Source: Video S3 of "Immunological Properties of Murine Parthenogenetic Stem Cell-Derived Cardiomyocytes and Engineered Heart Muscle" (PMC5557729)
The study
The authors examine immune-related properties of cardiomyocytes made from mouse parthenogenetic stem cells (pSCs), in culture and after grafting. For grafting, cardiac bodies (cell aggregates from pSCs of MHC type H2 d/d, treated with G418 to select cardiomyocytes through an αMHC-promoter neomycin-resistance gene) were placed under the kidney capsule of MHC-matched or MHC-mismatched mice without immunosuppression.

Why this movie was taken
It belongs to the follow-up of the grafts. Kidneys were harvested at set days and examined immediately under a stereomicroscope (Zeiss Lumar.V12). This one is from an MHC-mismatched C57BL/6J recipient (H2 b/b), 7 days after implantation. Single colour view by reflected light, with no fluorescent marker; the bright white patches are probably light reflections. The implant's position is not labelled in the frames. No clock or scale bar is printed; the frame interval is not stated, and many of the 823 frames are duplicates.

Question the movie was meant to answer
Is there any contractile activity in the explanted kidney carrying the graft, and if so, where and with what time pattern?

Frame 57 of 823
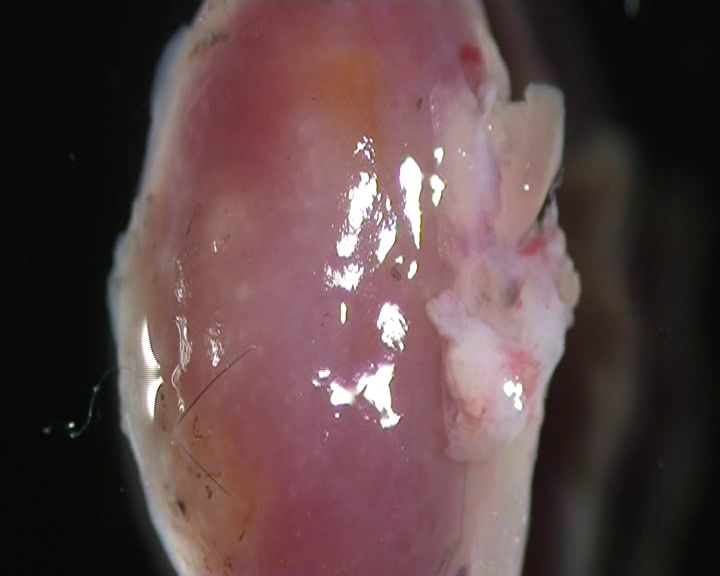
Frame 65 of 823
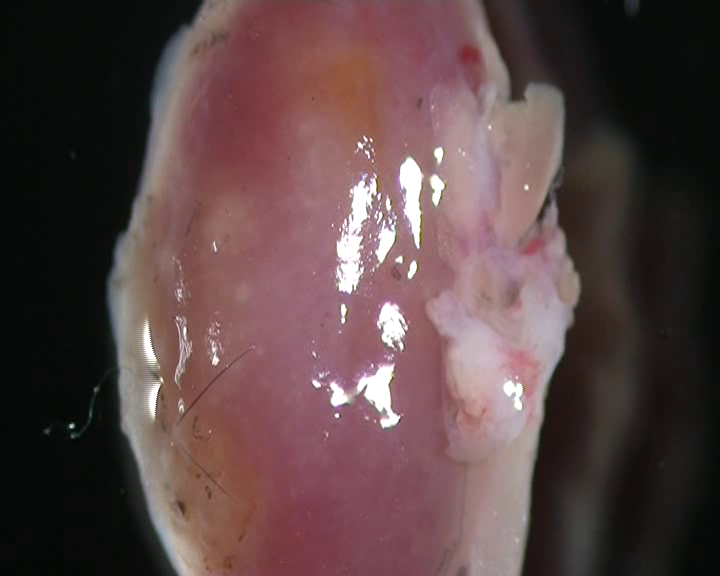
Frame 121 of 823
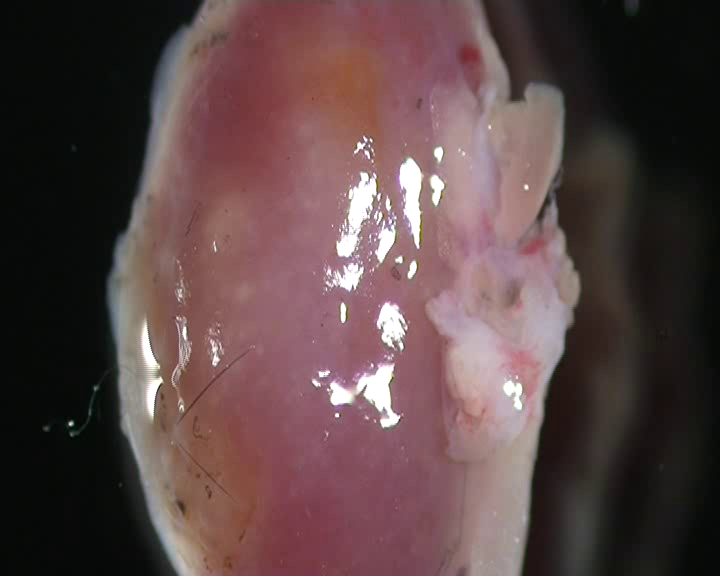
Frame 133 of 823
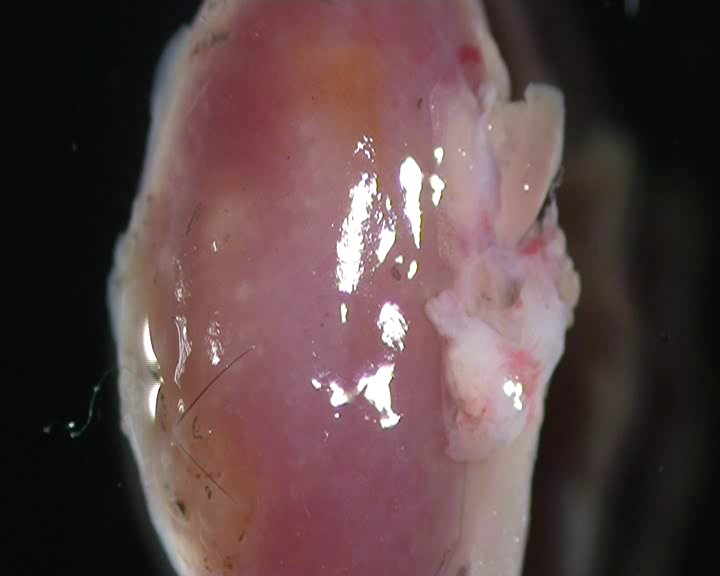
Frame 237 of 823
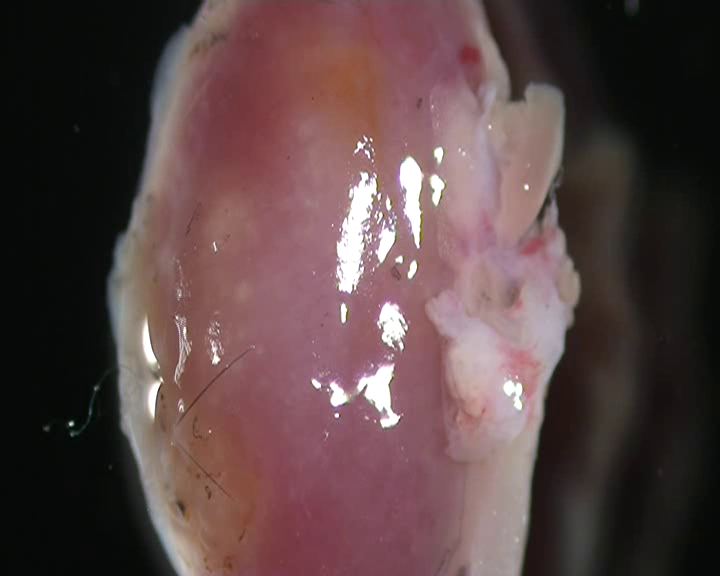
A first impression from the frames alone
The leading site alternates from beat to beat, a doubled version of the 2:1 rhythm. Seen: the leader of successive mid-cortex beats runs margin (57), mid-cortex (123), margin (209), mid-cortex (267), margin (361), mid-cortex (423), margin (515). The alternation breaks with margin at 597 and 645, then returns with mid-cortex (709) and margin (799). Gaps after mid-cortex-led beats are 86, 94, 92 and 90 frames; gaps after margin-led beats are 66, 58, 62, 82, 48 and 64, with no overlap. For most of the movie the pattern therefore repeats every four marginal twitches and two pulls, not every two and one. The notes mention alternating long and short gaps but not this order or its single breakdown. Established: coupled oscillators can show locked and period-doubled rhythms. Inference: each beat's direction seems to set the starting condition for the next. Eleven beats cannot exclude chance.

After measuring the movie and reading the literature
Early beats at one spot accompany switched order
In one mouse kidney carrying a graft of heart cells, a small spot at the kidney's edge moved before all 11 beats of the kidney's middle, and it was early in exactly the 4 beats that the middle had seemed to lead.

Cause cannot be tested from this movie: there is one kidney, no electrical signal and no second comparable recording. What follows separates what moved from why.

The reader's order of leaders is right in 11 of 11 beats. Once the margin's own twitch is separated from the pull of the mid-cortex, the margin starts 6.6-8.3 frames first in seven beats and 2.9-9.6 frames second in four. The gaps after the two kinds do not overlap. As a sequence this is weak evidence of a doubled rhythm: chance avoids adjacent mid-led beats in 21% of orders.

A spot the reader did not use gives a better account. A small reflection on the upper margin shifts before 20 of 20 later margin twitches and 11 of 11 mid-cortex beats. A scan of the frame finds no tissue consistently moving earlier. Its usual interval is 36-50 frames; four times it is 24-26, and these are exactly the four mid-led beats, against none of the seven margin-led ones. In these four, the lower margin starts 15-17 frames after the spot instead of 4-6.

The inference is that a focus at or near this spot sometimes fires early; the lower margin, having just twitched, answers late, and the rested mid-cortex overtakes it. The mid-cortex otherwise answers about every second beat. Early beats come at 105, 257, 409 and 695; none occurs after 537, where the alternation breaks.

Several measurements do not fit neatly. The delay from the spot to the mid-cortex varies in the early beats (14.4, 5.5, 9.1, 12.2), against 11.5-13.2 otherwise, so the mid-cortex may be partly self-timed. Recovery time alone does not explain its block: one event passed at 35.5 frames, while three at 35.6-38.9 failed. The spot is faint: blind detection gives 19 of 20 at a low threshold and 1 of 20 at a stricter one. Compression limits its timing to about four frames, near the 5.5-frame lead at beat 267. A focus beneath the surface, an echo or a second focus remain possible. Four of five unanswered beats soon after a mid-cortex beat precede an early one and none of four later does, but this was noticed afterwards.

The paper reports only that such grafts beat; Figure 5 and Supplementary Figure 7B show stills and histology. The nearest paper opened, PMC7523067, already describes beat-to-beat changes of activation in heart-cell grafts within hearts. What is left is one unreported instance under a kidney capsule. The coupled-oscillator account, in which each beat's direction sets the next, is not supported.

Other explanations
1. Two coupled oscillators, each beat's direction setting the next (the reader). Against: U comes first in 11 of 11 M beats and its short interval sorts 11 of 11. For: variable U-to-M delay leaves room for some self-timing of M. 0.12.
2. Hidden focus driving U, L and M separately. Not excluded; the surface scan cannot see beneath. 0.30, compatible with early beats as the cause of the switch.
3. Early beats are echoes from the M pathway. For: 4 of 5 unanswered U events 24.5-27.3 frames after M are followed by an early one, 0 of 4 at 33.8-38.9. Against: the fifth (537) is not; noticed afterwards. Untested, 0.20.
4. Independent second focus near U (parasystole). No test possible here. 0.25.
5. L triggered by M in mid-led beats. Against: L-M lag spreads 2.9-9.6, U-L only 14.6-17.1 (but U is quantised to 4 frames). 0.15.
6. Codec, drift or overlap artefact. The 12-frame key-frame spike and 4-frame steps are real but too small to make 24 versus 36-50; shifts stay at or below about 0.4 px except the last frames. 0.05.
7. Chance alternation of the sequence: not excluded for the order itself (0.21, 0.045).

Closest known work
Nearest: PMC7523067 (opened): human stem-cell heart grafts in injured guinea pig hearts show slow conduction, ectopy, spatial activation that varies beat to beat, and possible block from delayed recovery. Same: activation order changes between beats in a heart-cell graft. Differs: in heart, optical mapping; the passages read do not tie order to early beats.
PMC12900431 (opened): modulated parasystole with refractory block and conduction delay, in stem-cell spheroids and patients. Same rules, no multi-site graft.
PMC3285614 (opened): fetal myocardium under mouse kidney capsule beats regularly at about 70 per minute; no irregular rhythm in passages read.
PMC4482509 (opened): parthenogenetic cardiomyocytes entrained by host heart.
PMC11604727 (abstract only): group beating known since 1873.
Left as new: only the site order and early beats in a kidney-capsule cardiac-body graft, one explant.

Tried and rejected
Plain deviation of the margin mixes pull with twitch; replaced by templates. The margin pull component rising before M at beats 123 and 711 led to U. Order alone as evidence failed the first shuffle measure. Hook region unreliable at beat 709. Strict thresholds on U failed (1 of 20 at 6 units). Video S2 rhythm search failed. Real-time rates not computed because the frame interval is unstated.

